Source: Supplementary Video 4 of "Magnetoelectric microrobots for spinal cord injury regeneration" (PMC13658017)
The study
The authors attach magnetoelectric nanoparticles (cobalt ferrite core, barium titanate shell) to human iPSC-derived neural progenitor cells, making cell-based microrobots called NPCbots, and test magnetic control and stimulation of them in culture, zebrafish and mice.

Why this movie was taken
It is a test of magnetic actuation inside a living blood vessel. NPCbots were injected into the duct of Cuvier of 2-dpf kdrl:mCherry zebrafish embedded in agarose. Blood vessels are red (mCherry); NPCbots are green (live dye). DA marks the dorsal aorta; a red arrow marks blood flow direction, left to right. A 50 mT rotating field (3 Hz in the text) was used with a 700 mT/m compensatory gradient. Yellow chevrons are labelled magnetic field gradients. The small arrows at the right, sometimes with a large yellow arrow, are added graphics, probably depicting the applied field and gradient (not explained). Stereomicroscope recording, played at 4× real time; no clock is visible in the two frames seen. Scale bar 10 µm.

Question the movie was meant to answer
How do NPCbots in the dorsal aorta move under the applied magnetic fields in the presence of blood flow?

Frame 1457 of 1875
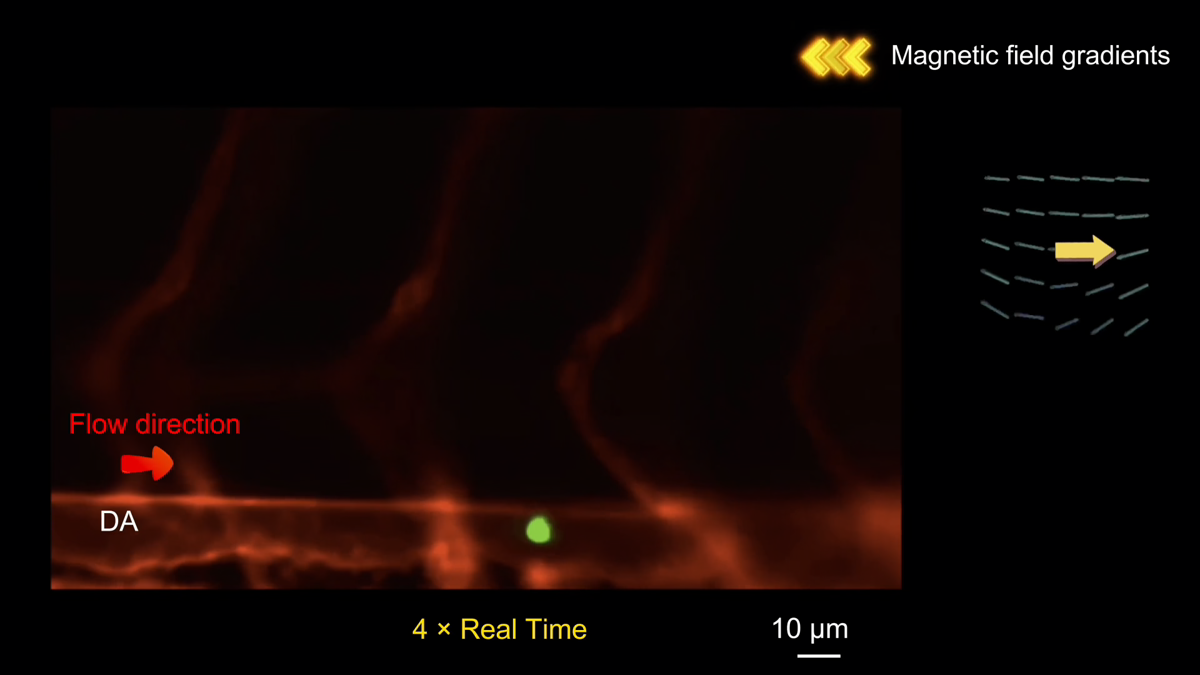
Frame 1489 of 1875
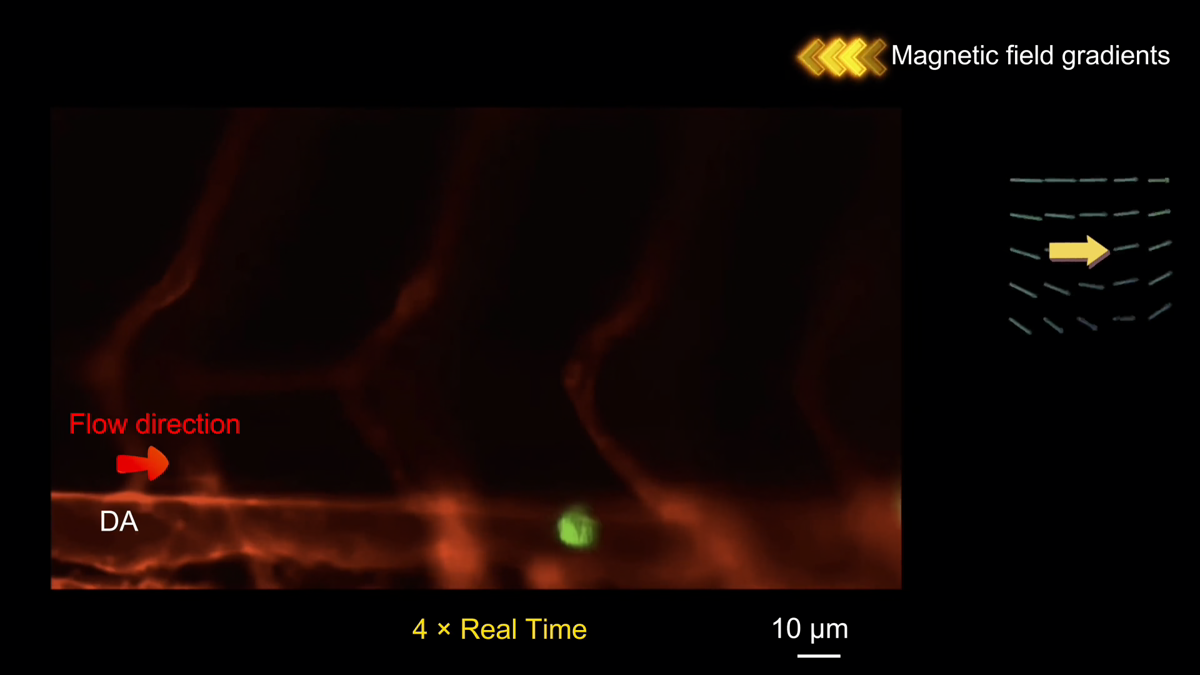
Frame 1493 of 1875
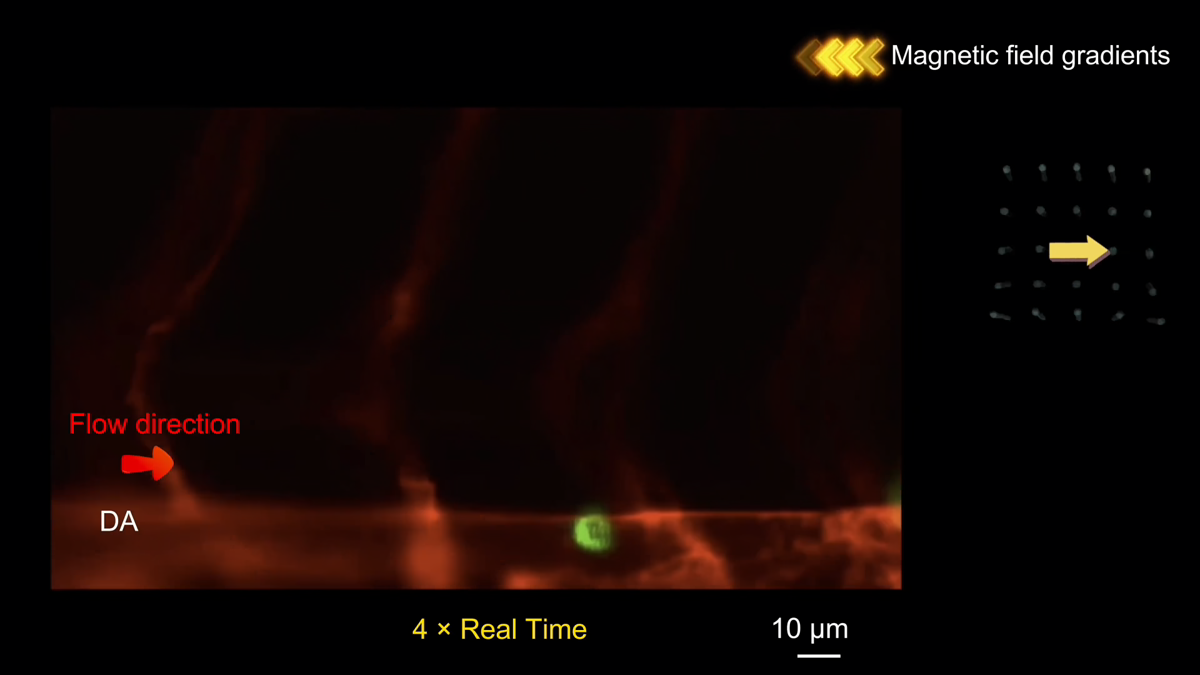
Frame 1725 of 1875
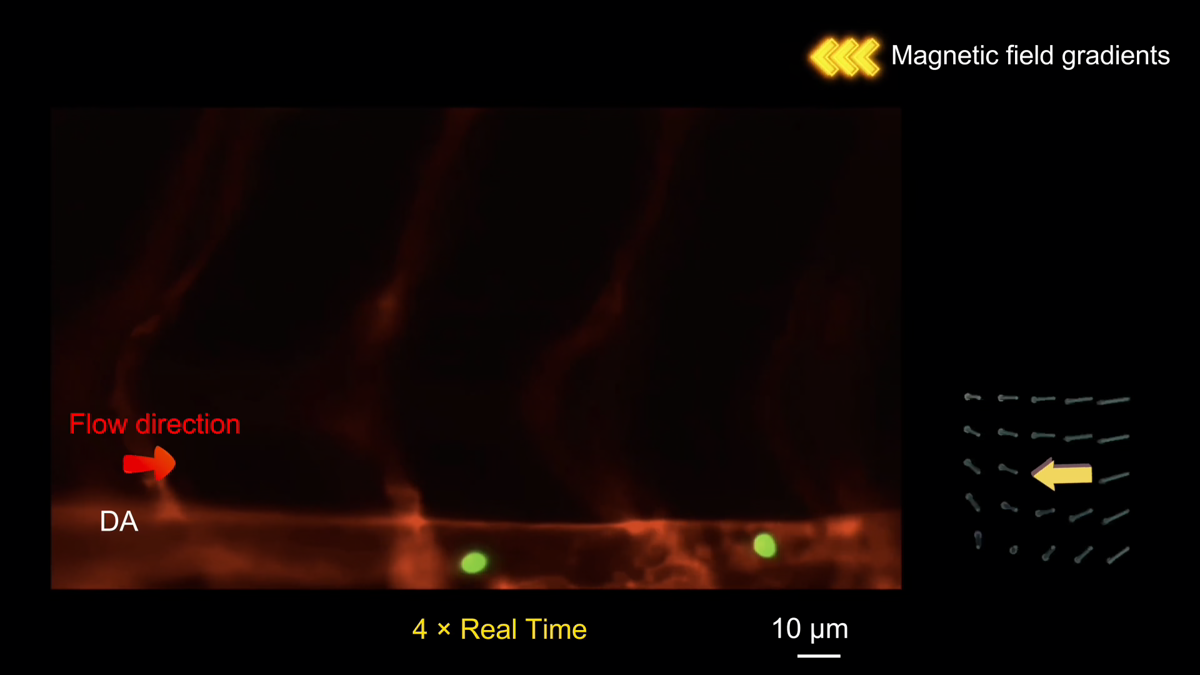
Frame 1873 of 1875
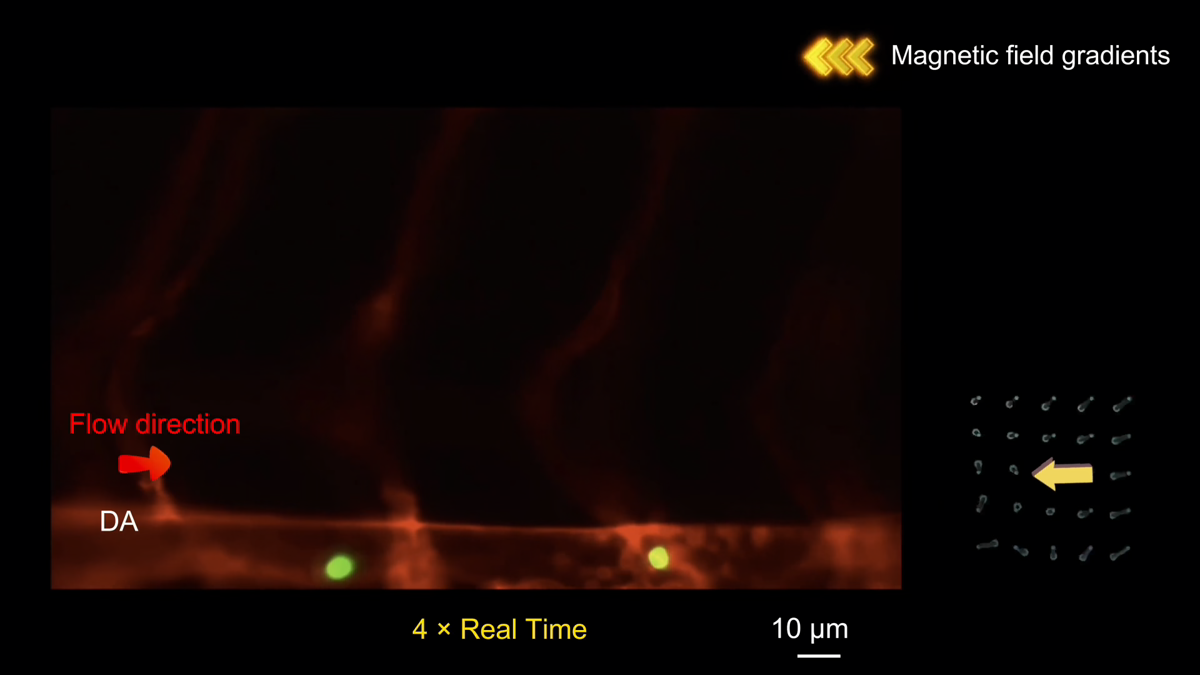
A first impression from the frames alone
Rounded mCherry-bright bodies crowd the lumen and creep against the marked blood flow. Frames: once the downstream stretch is in focus, rounded bodies a few micrometres wide and without live dye lie in the lumen. The earlier notes tracked them moving upstream with both NPCbots while the walls stayed nearly still. Established knowledge: kdrl reporters mark endothelium and hemogenic endothelium, and blood stem-cell precursors emerge from the aortic floor at around this age. Possible identities are stagnant blood cells with residual mCherry, newly emerged hematopoietic cells, shed endothelium, or a loose clot formed around injected cells. Their upstream creep suggests that blood is stagnant or flowing slowly backwards here, so the test may not be one against normal flow. I rank stasis highest, but the identity of the bodies is open.

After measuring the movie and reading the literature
Cells creep backwards where blood should flow fast
In one fish aorta where tiny cell robots were said to be steered with and against strong blood flow, the few other cells that can be followed creep slowly opposite to the marked flow, in two stretches while the robot moves the other way.

The missing tests come first. There is no field-off period, uninjected fish, blood-cell marker or fast imaging, and the paper's figure of this experiment could not be opened. The statement below concerns one aorta in one movie; the cause is untested.

A 2-dpf zebrafish aorta normally carries red cells tailward at median peaks of 1,689-2,745 µm/s. Here, luminal cells can be followed creeping the other way.

In the late stretch, rounded or rimmed red bodies lie beneath the roof and around the oblique branch. My first tracks partly locked onto the second robot; I withdrew them and masked the robots. Of 17 seeds, 8 tracked reliably: 3 moved clearly upstream relative to the wall (the best by 97 px, 23 µm), 1 was marginal, and 4 did not, one of these shifting 15 px downstream. Patches near the second robot stepped upstream in 18 of 19 refreshes and never downstream by more than 2 px, in time with the robot (Spearman 0.88). Farther patches were upstream in 15 of 21 and downstream in 3, and followed the robot only weakly (0.39). So the robot may be riding with, or dragging, its neighbours; the data cannot say which.

Two earlier stretches separate the drift from the robot. A dim red body goes from x 529 to 197 between frames 385 and 993 (possibly two bodies, since the robot passes it), while wall features drift only 25-35 px. In frames 753-897 it moves 144 px upstream while the robot moves 153 px downstream. A weaker body does likewise in frames 201-329 (56 px; wall 5-6 px). Upstream bodies thus occur in 3 of 5 stretches, a clear independent downstream body in 0 of 5, and no trackable mover in 2 of 5.

At an assumed 25-30 frames/s the speeds are of order 1 µm/s. I infer that normal flow was absent or nearly so where filmed (about 70%). This questions, for this movie, the paper's reading that travel 'against' flow met resistance from opposing flow, because visible cells drift the same way as those legs. The text and captions I read give no blood velocity.

Stagnant blood cells are the likeliest identity (about 50%). Particle-loaded bystanders or dead robots drawn by the left-pointing gradient are not excluded. A stopped heart is not general in the study, since the heart region in Video 5, another view, changes strongly.

Nearest known work is acoustic bubble manipulation after the same injection route (PMC8956268). Circulatory arrest after injection is familiar, so this is a new case of a known kind. Fast imaging of labelled red cells, field off and on, would settle it.

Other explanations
1. Magnetically loaded bystanders or dead NPCbots (about 20%). FOR: the gradient chevrons point left throughout and the bodies go left; L3224 kits contain a red dead-cell stain (established knowledge; use not stated). AGAINST: bodies ignore the field-arrow direction the bot obeys in frames 753-897. Not excluded, and still needs near-absent flow.
2. NPCbots push or drag the fluid column (about 15% as sole cause). FOR: bot-masked near patches follow NPCbot 2 (0.88). AGAINST: farther patches follow it weakly (0.39), and an upstream body far from NPCbot 1 moves opposite to it.
3. NPCbot 2 is passively carried by the surrounding column (about 45%, compatible with the main reading). FOR: steps nearly equal to its neighbours. AGAINST: co-movement cannot tell carrier from carried. NPCbot 1 is not simply carried: it moves right in frames 1533-1597 and 753-897 while bodies go left.
4. Headward venous flow seen through the aorta (about 8%). AGAINST: the bodies lie under the aortic roof or mid-lumen, and normal 2-dpf venous flow is also about 1,200-1,500 µm/s. No optical section proves the depth.
5. Drift, refocus or crawling cells (under 8%). AGAINST: wall drift is -5 to -35 px against -56 to -332 px; about 1 µm/s is fast for crawling (established knowledge).
6. Aliasing of pulsatile flow (under 5%). AGAINST: the same shapes recur unsmeared with correlations at least 0.84-0.91.
7. Newly emerged blood stem cells or shed endothelium: possible for some bodies; one red channel cannot decide.

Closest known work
Nearest: PMC8956268 (opened): acoustic microbubbles moved against flow in zebrafish vessels after duct of Cuvier injection. Same route, vessel and idea of comparing with neighbouring blood cells; it states that blood cells were hardly affected and that strong drive can stop the heart. Differs: ultrasound, older fish (3 dpf), no headward creep of cells in the passages read.
PMC9251365 (opened): 2-dpf aortic red-cell velocity, healthy flow, no robots.
PMC1955438 (opened): 0.25 cm/s at 48 hpf, 0.15 cm/s under a cardiac-suppressing tricaine dose, so anaesthesia of that degree does not give micron-per-second flow.
PMC8020797 (not opened, abstract only): microrollers against physiological flow in vitro.
Left as new: only that, in this one published magnetic-robot movie, unlabelled luminal cells creep headward, partly while the robot goes the other way. My searches were limited, and circulation arrest after injection is familiar (established knowledge).

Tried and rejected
Whole-image shift for wall motion was dominated by fixed overlays; replaced by local wall tracking. Unmasked tracks in a check locked onto NPCbot 2 and are withdrawn; replaced by bot-masked tracks, which lost or failed 9 of 17 seeds. The unmasked all-patch average in a check did not correlate with either bot (0.15 and 0.22, not significant). Blobs just ahead of the bot in frames 153-193 match its own next position, as if the channels were taken in turn, and were not counted; a blob at 695 px (frame 233) and other near-bot blobs are unexplained and not counted. Stretches 1013-1225 and 1297-1485: peaks sit on wall or branch or appear with refocus; not evidence of no motion. A body width from a check (35 px) may span two bodies and is not relied on. Bot travel 242 to 882 px is about 152 µm, compatible with the paper's 156 µm.

